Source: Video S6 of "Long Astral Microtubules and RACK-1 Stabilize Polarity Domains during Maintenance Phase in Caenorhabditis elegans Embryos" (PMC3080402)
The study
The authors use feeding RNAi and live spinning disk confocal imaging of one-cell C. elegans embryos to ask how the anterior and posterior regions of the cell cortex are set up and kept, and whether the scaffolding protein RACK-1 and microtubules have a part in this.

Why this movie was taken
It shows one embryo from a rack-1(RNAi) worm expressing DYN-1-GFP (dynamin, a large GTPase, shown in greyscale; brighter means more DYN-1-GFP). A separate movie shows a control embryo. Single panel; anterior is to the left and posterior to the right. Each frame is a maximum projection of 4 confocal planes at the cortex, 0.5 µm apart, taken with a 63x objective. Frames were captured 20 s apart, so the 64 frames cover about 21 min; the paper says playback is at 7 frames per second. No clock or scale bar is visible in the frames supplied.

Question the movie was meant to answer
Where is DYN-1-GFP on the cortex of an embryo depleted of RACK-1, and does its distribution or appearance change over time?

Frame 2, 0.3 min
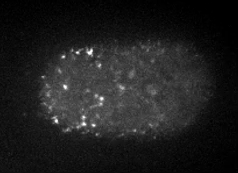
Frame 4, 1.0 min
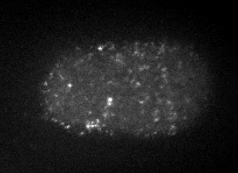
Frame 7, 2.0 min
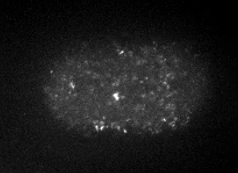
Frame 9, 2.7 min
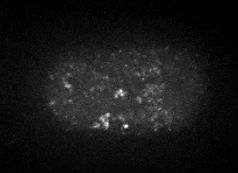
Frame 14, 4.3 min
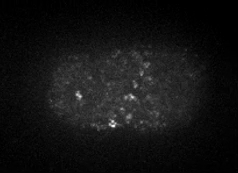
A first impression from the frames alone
Small DYN-1 foci enter the posterior half, then their rear boundary sweeps forward as a transverse row. Frames show foci almost confined to the anterior half at 0.0 min. Many small foci lie behind mid-embryo by 1.0 to 2.3 min. From 2.7 min the rear clears again, and the foci coarsen into patches and a loose line across the embryo that sits farther anterior at each step (3.3, 4.0, 4.7 min). The posterior outline barely moves during the sweep. In established work, anterior cortical flow clears the posterior during polarisation. It is inference that RACK-1 loss lets endocytic sites escape the anterior domain and that a second sweep partly corrects this. The summary reports about 35% of foci in the rear third at 1.0 to 2.7 min, against 3 to 12% in one control. A shallower imaged slab during the spread is the main rival explanation.

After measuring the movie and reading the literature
Dynamin spots spread backward, then clear forward again
In the one worm embryo shown lacking RACK-1, dynamin spots spread into the rear half and the rear then cleared again well before the division furrow; the paper already reports the spread and its correction, and a control embryo shows a forward shift of similar size.

What counts against the reading comes first. Only one RACK-1-depleted DYN-1 movie exists, its focus drifts, and the control embryo shows a forward shift of the rear edge about as large (0.098 versus 0.112 of embryo length). So a special 'second sweep' caused by RACK-1 loss is not supported. My earlier idea that both halves converge also weakened: during the sweep, the front-half flow interval includes zero.

The observation itself holds. Almost no DYN-1 foci lie in the rear at the start; about a third do by frames 5-10, and 0.07-0.16 in frames 13-16. The rear limit moves from 0.783 to 0.671 with separate intervals. Clearing is not perfect, with rear shares up to 0.26 later.

Focus is a partial cause at most. Outline area falls 17%, but only 1% between frames 2 and 4, when the rear share doubles, and the posterior rim gains foci it lacked. However, no directed flow was found in the rear during the spread, so foci may appear in place rather than travel there. During clearing, rear flow is forward, though correlations are weak; loss of foci may contribute.

The entry is the abnormal part. It is absent in the one DYN-1 control, where the rear share never exceeds 0.07, though that movie starts late enough to hide an earlier entry. PAR-6 and PAR-2 move out and back in two other RACK-1-depleted cortical movies; the three-colour movie does not show it by eye. The paper's own counts are 7/12, 4/7 and 5/10, so many embryos lack it.

The paper reports the spread, its correction and the clumping, and its Figure 3 uses this movie. It places correction at furrow initiation or anaphase and suggests furrow-linked flow or regrowing astral microtubules. What remains is timing: here most of the return falls in frames 8-15, whereas the paper's furrow-initiation panel matches frame 32 and slight narrowing starts near frame 26. The PAR-6 movie also returns early, the PAR-2 movie gradually. The clock is doubtful: panels E and F are 100 s apart on film, and Figure 4's pseudocleavage-to-furrow interval does not fit frame 2.

Seen: spread, return, early timing in frames. Untested: the role of RACK-1, microtubules, myosin, and the nature of the foci. The nearest other paper opened describes similar relaxation and re-sharpening for ECT-2. This is a confirmed, mostly reported finding.

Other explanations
(1) Shallower slab reveals existing foci: 15-20% as main cause. For: outline and background shrink, no directed rear flow during the spread. Against: frame 1 rim is visible yet has no posterior foci and later gains them; the rear clears again with a near-steady outline; paper count 7/12.
(2) The return is ordinary flow present in controls: about 65%. For: S5 rear limit moves forward 0.098 of length (0.640 [0.618-0.664] to 0.542 [0.517-0.569]) against 0.112 in S6, and S5 rear flow is -2.15 [-3.62,-1.16] px per frame, no slower than S6. Against: one control, low correlations, different start position; S5 edge partly rebounds to 0.575.
(3) Selective loss of posterior foci rather than transport during clearing: about 20%. For: count falls 29 to 9, posterior correlation only 0.13-0.19. Against: negative rear flow whose interval excludes zero.
(4) Drift or roll: under 5%; posterior pole steady from frame 2.
(5) Bleaching: under 5% for the rear-specific clearing; noise-scaled detection still shows it, though bleaching does contribute to the fall in absolute counts.

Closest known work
Nearest, opened: PMC3080402 (the source). Same: spread, correction, clumping, with counts. Left over: only the timing and kinetics of the return in this movie. PMC9799973 (opened, passages): ECT-2 asymmetry attenuates after polarization and rises again in anaphase, and anterior-directed flows accompany polarization and cytokinesis; similar relax-then-resharpen logic, but wild type and no DYN-1 or RACK-1. PMC3335856 (opened, passages): RAB-5 depletion gives a smaller PAR-6 domain and longer PAR-6 puncta residence; boundary shifts the opposite way. The source's ref. 45 (furrow repositions PAR boundaries) was not found by search and not opened; known only through the source's Discussion. PMC6803361 and PMC7546906: openings only, long-range flow in cytokinesis.

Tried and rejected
Convergent flow, my earlier reading: in bootstrap the front interval includes zero during the sweep, so it is kept only as an eye-read and kymograph impression of a few bright clusters. RACK-1-specific second sweep: the control has a similar shift. Three-strip frame-pair correlation too noisy. Seeded tracking jumped and merged seeds. Boundary fits after frame 17 scatter 0.56-0.89. Automatic furrow widths: S6 falls from 85-89 to 79 px at frame 26 and 66 at frame 32; S5 drops at frames 27-31; S2 too noisy to date its furrow, so S2 timing is by eye. S4 furrow was not dated. No duplicate frames, negligible saturation. S1: boundary 165 to 133 then 136-146, no comparable overshoot. S5 opens with its edge already advanced, so an earlier entry in controls cannot be excluded.

